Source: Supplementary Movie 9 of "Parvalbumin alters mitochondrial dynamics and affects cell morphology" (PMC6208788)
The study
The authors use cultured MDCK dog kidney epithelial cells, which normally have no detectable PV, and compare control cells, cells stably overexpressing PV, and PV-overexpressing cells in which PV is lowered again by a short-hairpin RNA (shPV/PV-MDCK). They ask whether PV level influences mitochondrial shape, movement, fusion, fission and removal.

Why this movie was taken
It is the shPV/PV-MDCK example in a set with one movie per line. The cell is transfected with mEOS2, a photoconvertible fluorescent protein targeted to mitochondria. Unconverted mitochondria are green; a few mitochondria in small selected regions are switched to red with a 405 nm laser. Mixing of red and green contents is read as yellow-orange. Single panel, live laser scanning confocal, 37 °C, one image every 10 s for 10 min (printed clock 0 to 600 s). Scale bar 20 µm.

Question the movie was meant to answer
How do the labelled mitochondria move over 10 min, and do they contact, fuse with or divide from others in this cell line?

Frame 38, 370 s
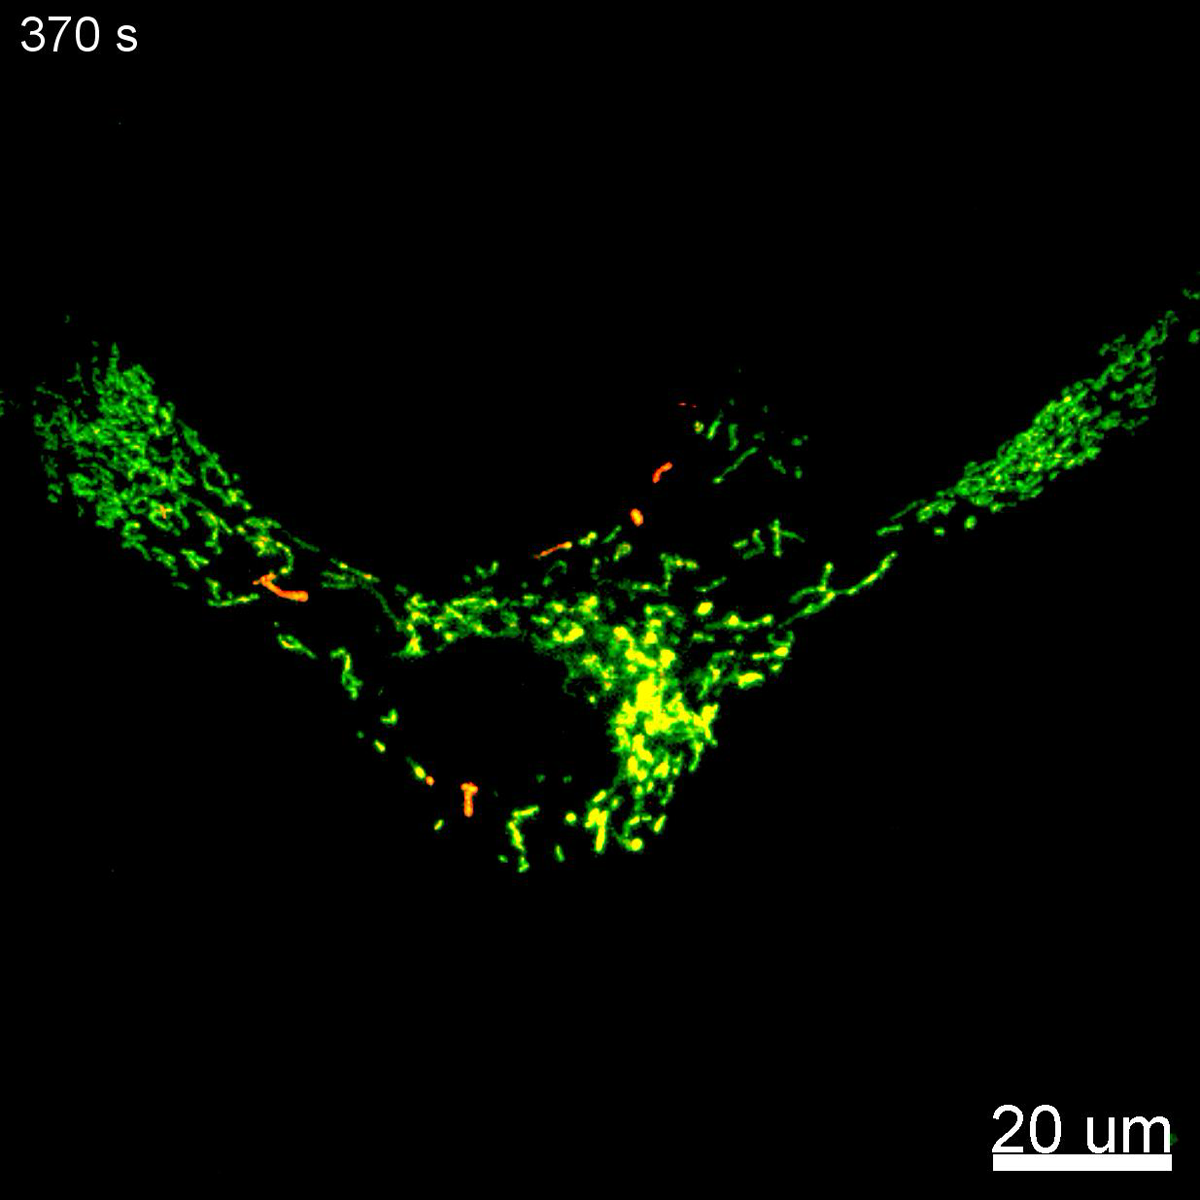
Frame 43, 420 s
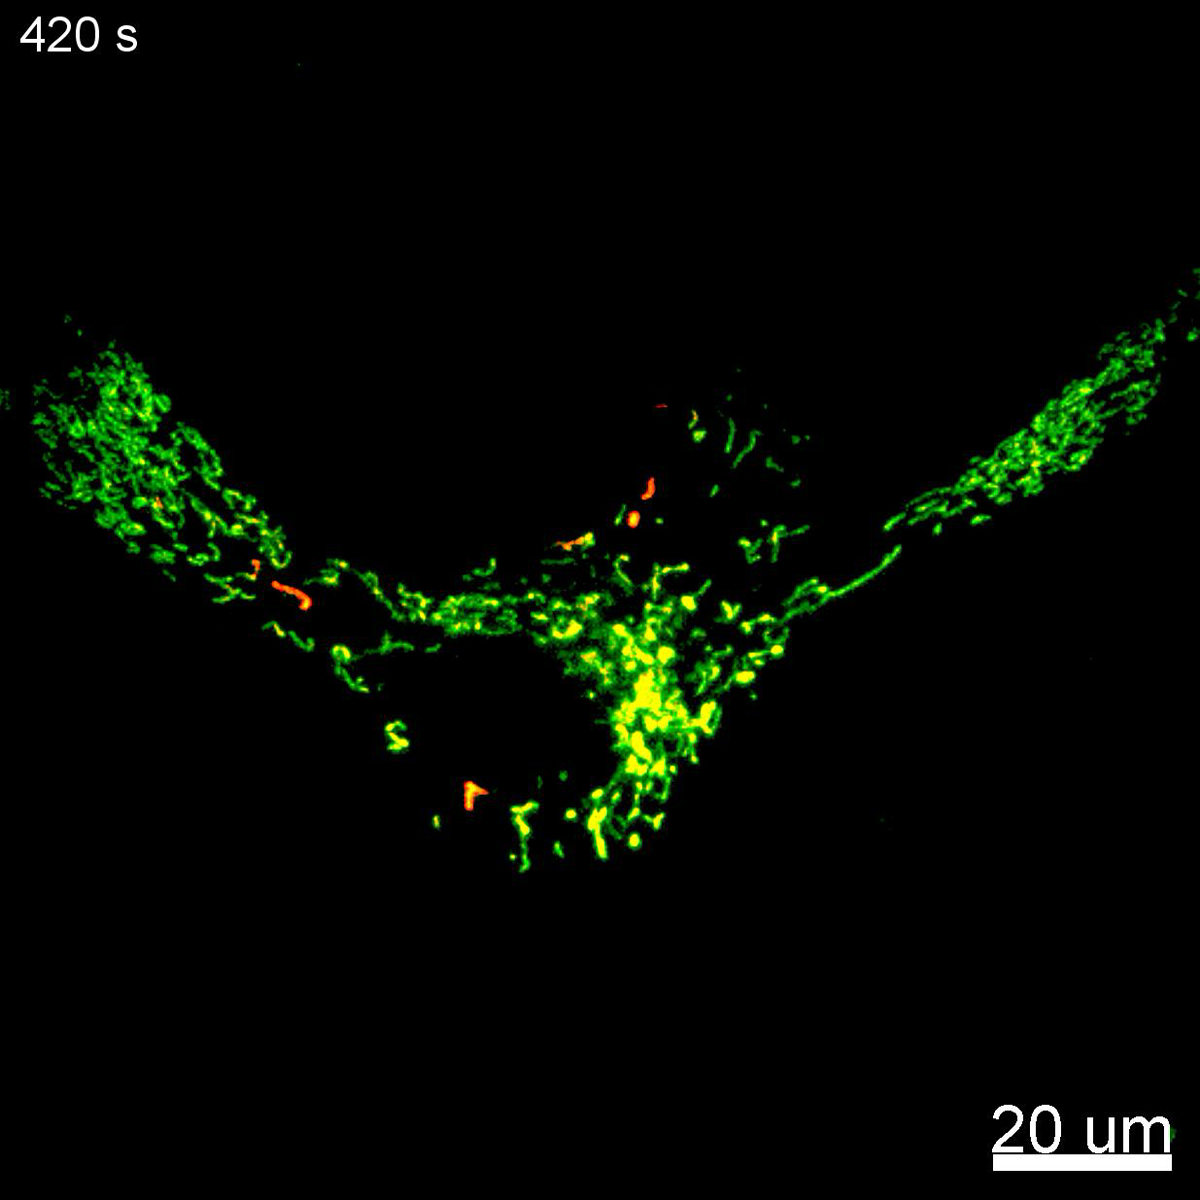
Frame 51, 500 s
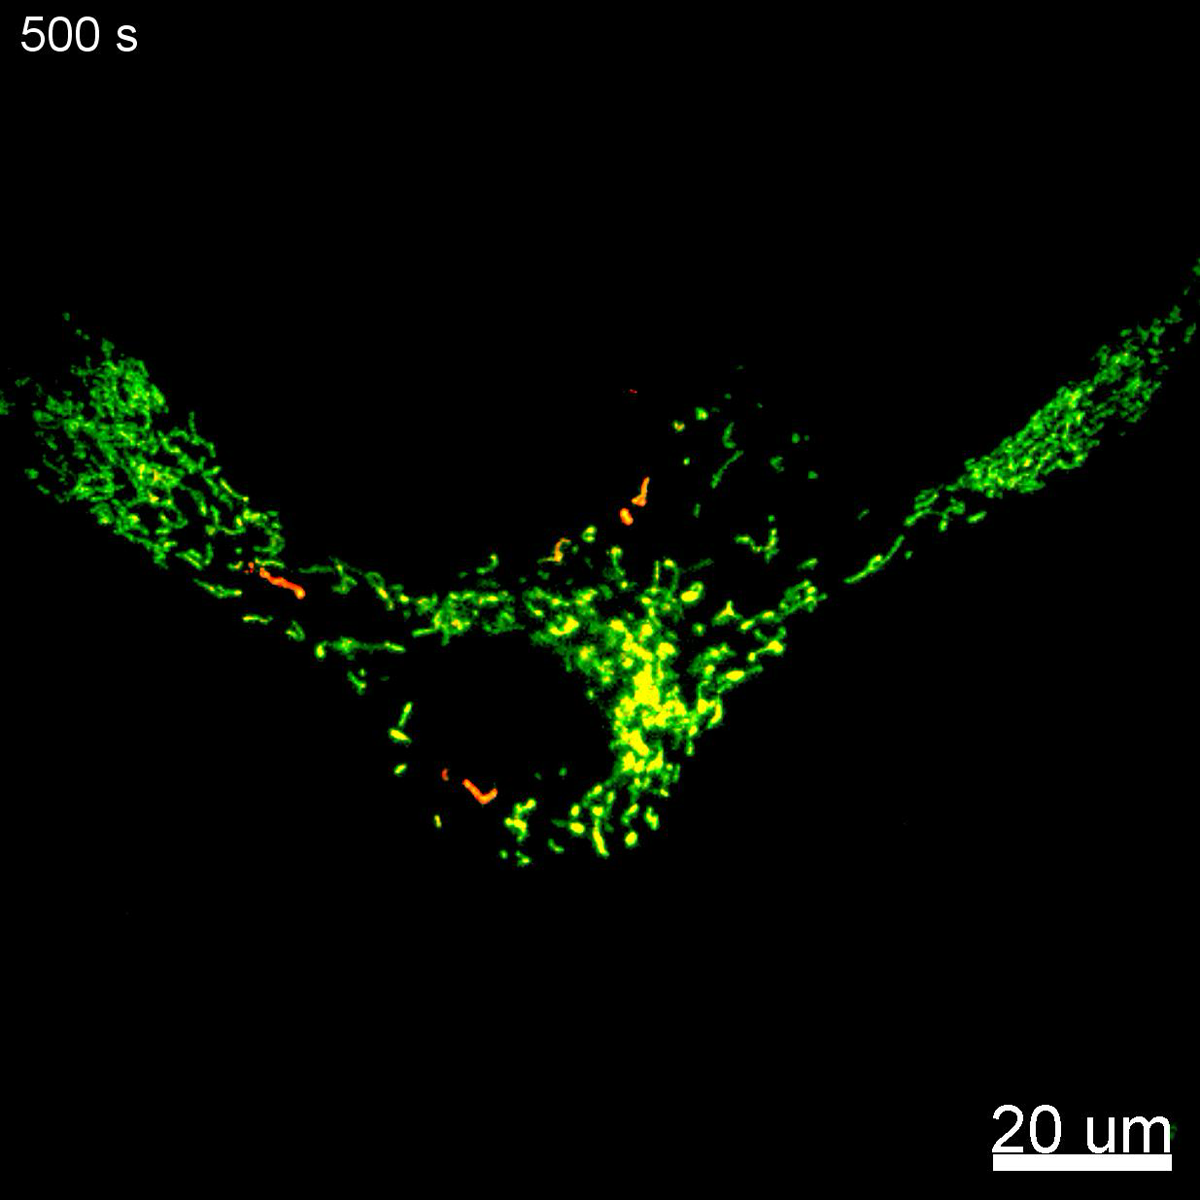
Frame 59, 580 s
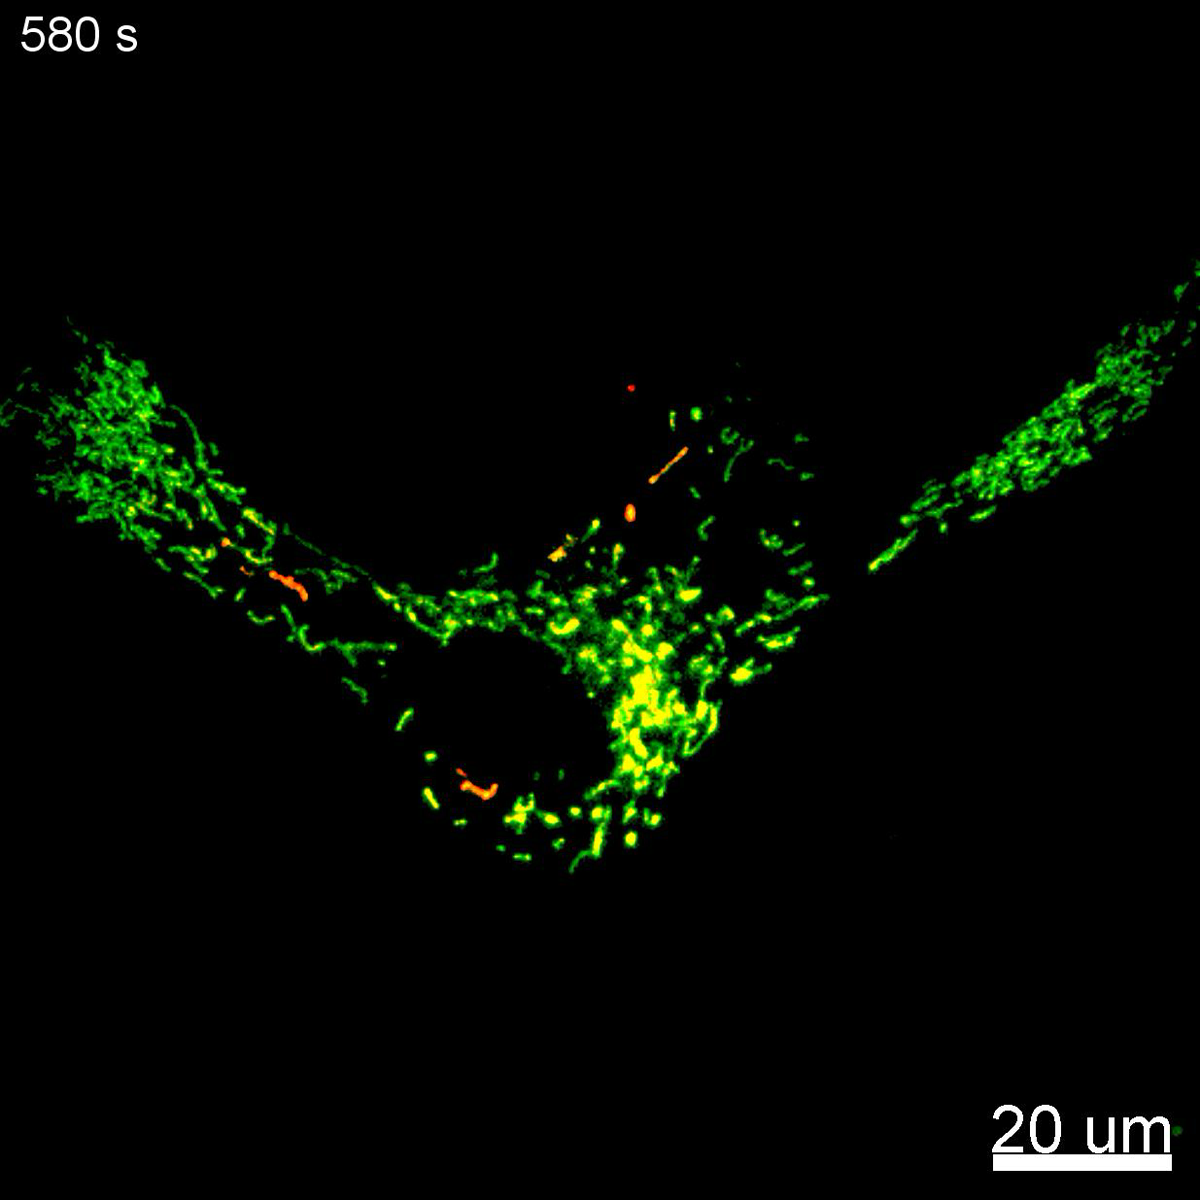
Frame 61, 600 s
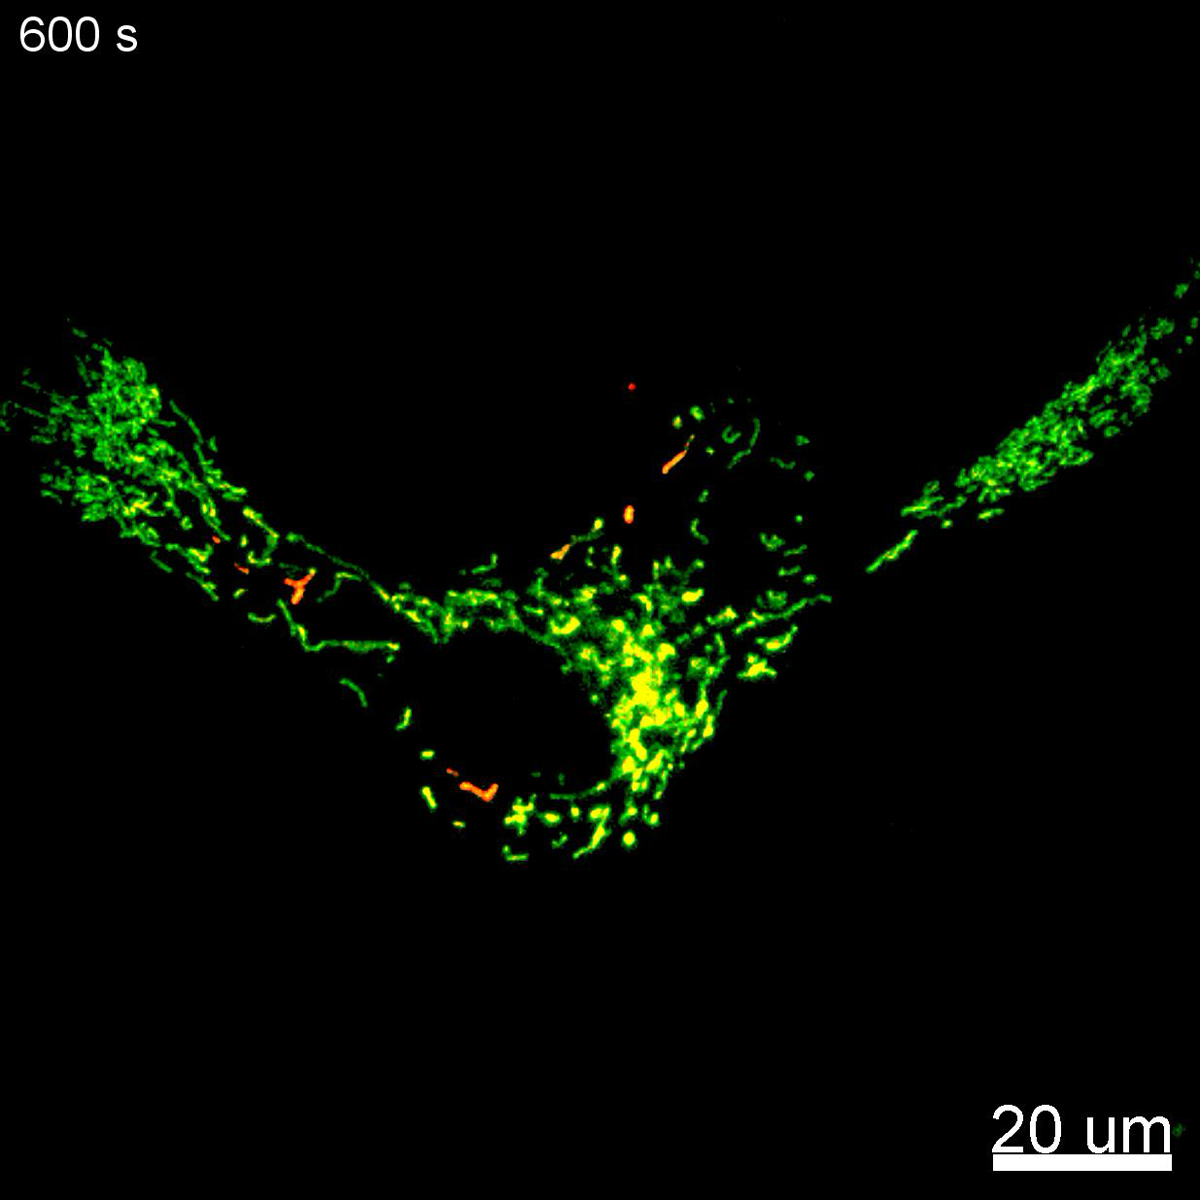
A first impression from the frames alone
About 40–60 s separate stable contact from even matrix mixing in the best fusion event. Seen: the two rods meet end to end at 440 s, lie together but distinct at 450–470 s, form a forked, patchily mixed body at 480–490 s and are evenly mixed by 500–510 s. Established: outer and inner membranes fuse in separate steps, and a soluble matrix protein normally equilibrates within seconds once a matrix is continuous. Inference: the delay may be docking or outer-membrane fusion waiting for inner-membrane fusion, and the patchy phase may reflect a narrow pore or cristae slowing diffusion. Lying at different depths until about 480 s could mimic the delay.

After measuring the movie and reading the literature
Two mitochondria touch first, mix quickly later
In one fusion seen in one cell, a red and a green mitochondrion lie against or across each other for about 40 seconds with a shifting meeting point, and their contents then mix within roughly 10 to 20 seconds; what causes the wait cannot be told from this movie.

This rests on one fusion in one cell. The tests that would decide the cause of the delay (z-stack, outer-membrane marker, faster imaging, repeats) cannot be run here.

A short unconverted (green) mitochondrion and a photoconverted (red) rod meet in this MDCK cell at 440 s and are one orange mitochondrion by 500-510 s. The fusion is real: the green signal of the two rods before contact (13.7 + 17.2 thousand grey levels) matches that of the joined body (32), and the intermediate colour lasts to 600 s.

The first reader saw a stable contact and then slow, patchy mixing. The wait is there; the two labels are not supported.

First, the contact is not stable throughout. Measured along the red rod from lower end (0) to upper end (1), the meeting point is at 0.06, 0.50, 0.87, 0.59 and about 0.78 at 440 to 480 s. An outer-membrane junction formed at 440 s should not travel from one end to the other (inference). But overlap blurs this measure, and from 460 s the contact stays on the upper part, so docking during the last 20-30 s remains possible.

Second, mixing is not slow. The greenest part of the green rod keeps a red fraction of 0.03-0.12 from 420 to 480 s and is 0.44 at 490 s; colour scatter in the body falls from 0.20 to about 0.1. The fork at 480 s is unmixed geometry, and only 490 s is intermediate. Mixing took about 10-20 s, with little sign of a narrow pore. The slight rise before 480 s and unequal lobes at 530 s are the points against.

Controls fit ordinary contact. In Movie 8, two of two short contacts examined end without lasting colour change; a longer apposition in frames 50-61 shows no clear mixing, although its ratio is slightly lower. The paper counts contacts about five times as often as fusions in this line. None of three opened movies gave an independent fusion to time.

Fig. 5g shows this same event without its intermediate frames, Fig. 6i-l gives rates only, and no interval is reported. That apposed mitochondria may not share matrix protein, and that continuous matrix mixes in seconds, is in print (PMC3981180); inner-membrane dwell times of about 20 s are known in vitro (PMC7299343).

Verdict: a real fusion, about 40 s of shifting apposition, then rapid mixing. The cause of the wait is untested, and nothing here shows a distinct intermediate.

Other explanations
1. Docked rods waiting to fuse. For: they stay together 40 s, and the contact is on the upper part of the red rod at 460-480 s. Against: the contact position shifts from one end to the other over 440-460 s. Possible for the last 20-30 s. About 0.2.
2. Outer membranes already fused, waiting for the inner membranes. For: established two-step fusion. Against: moving contact at 440-460 s; no outer-membrane marker, so untested afterwards. About 0.06.
3. Narrow pore or cristae slowing mixing. For: small rise of the greenest patch (0.03 to 0.12) and unequal lobes at 530 s. Against: jump to 0.44 in one frame. About 0.03; a few seconds of slowing at 480-500 s cannot be excluded.
4. No fusion, only superposition. Against: conserved green and about 100 s of intermediate colour in a moving, stretching body. About 0.01.
Different depths until about 480 s is part of the best explanation and cannot be separated from side-by-side contact without a z-stack.

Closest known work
- Nearest opened: PMC3981180 (Santo-Domingo 2013): mitochondria that look fused on a confocal can fail to exchange matrix paGFP, while paGFP reaches its full area about 2 s after activation where the matrix is continuous. Same: apposition is not matrix continuity, and continuous matrix mixes in seconds. Differs: no red/green timing of a single encounter. Left as new: only the timing of one encounter.
- PMC6208788 (opened): same event in Fig. 5g; rates, not the interval.
- PMC7299343 (opened, Ge 2020): sequential outer then inner fusion; l-Opa1 dwell about 20 s in vitro, about four-fold shorter with s-Opa1. Inner-membrane step only.
- PMC8728091 (opened): content release 20 s to 30 s or more with asymmetric cardiolipin, in vitro.
- PMC3359327 (abstract opening only): fusion/fission sequences in HeLa and MEF cells.
- Liu 2009 kiss-and-run was not reached; the PMC id I tried was not in the open collection.

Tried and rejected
- Mean ratio of the body: segmentation merges with the bulb at 450-470 s, so I used the greenest patch.
- Automatic removal of the bulb to track the contact gave a position at 460 s only; replaced by hand-set cuts checked at three colour thresholds.
- Second fusion in Movie 9 (inner rod, 170-270 s): several pieces overlap; start cannot be assigned.
- Lower-left crop missed the converted region.
- Movie 7 regions: crowded or joined at the start.
- Movie 8: two converted bodies merge at about 290-330 s with the same colour; mixing cannot be timed.
- Splice or drift: not supported over frames 39-58.

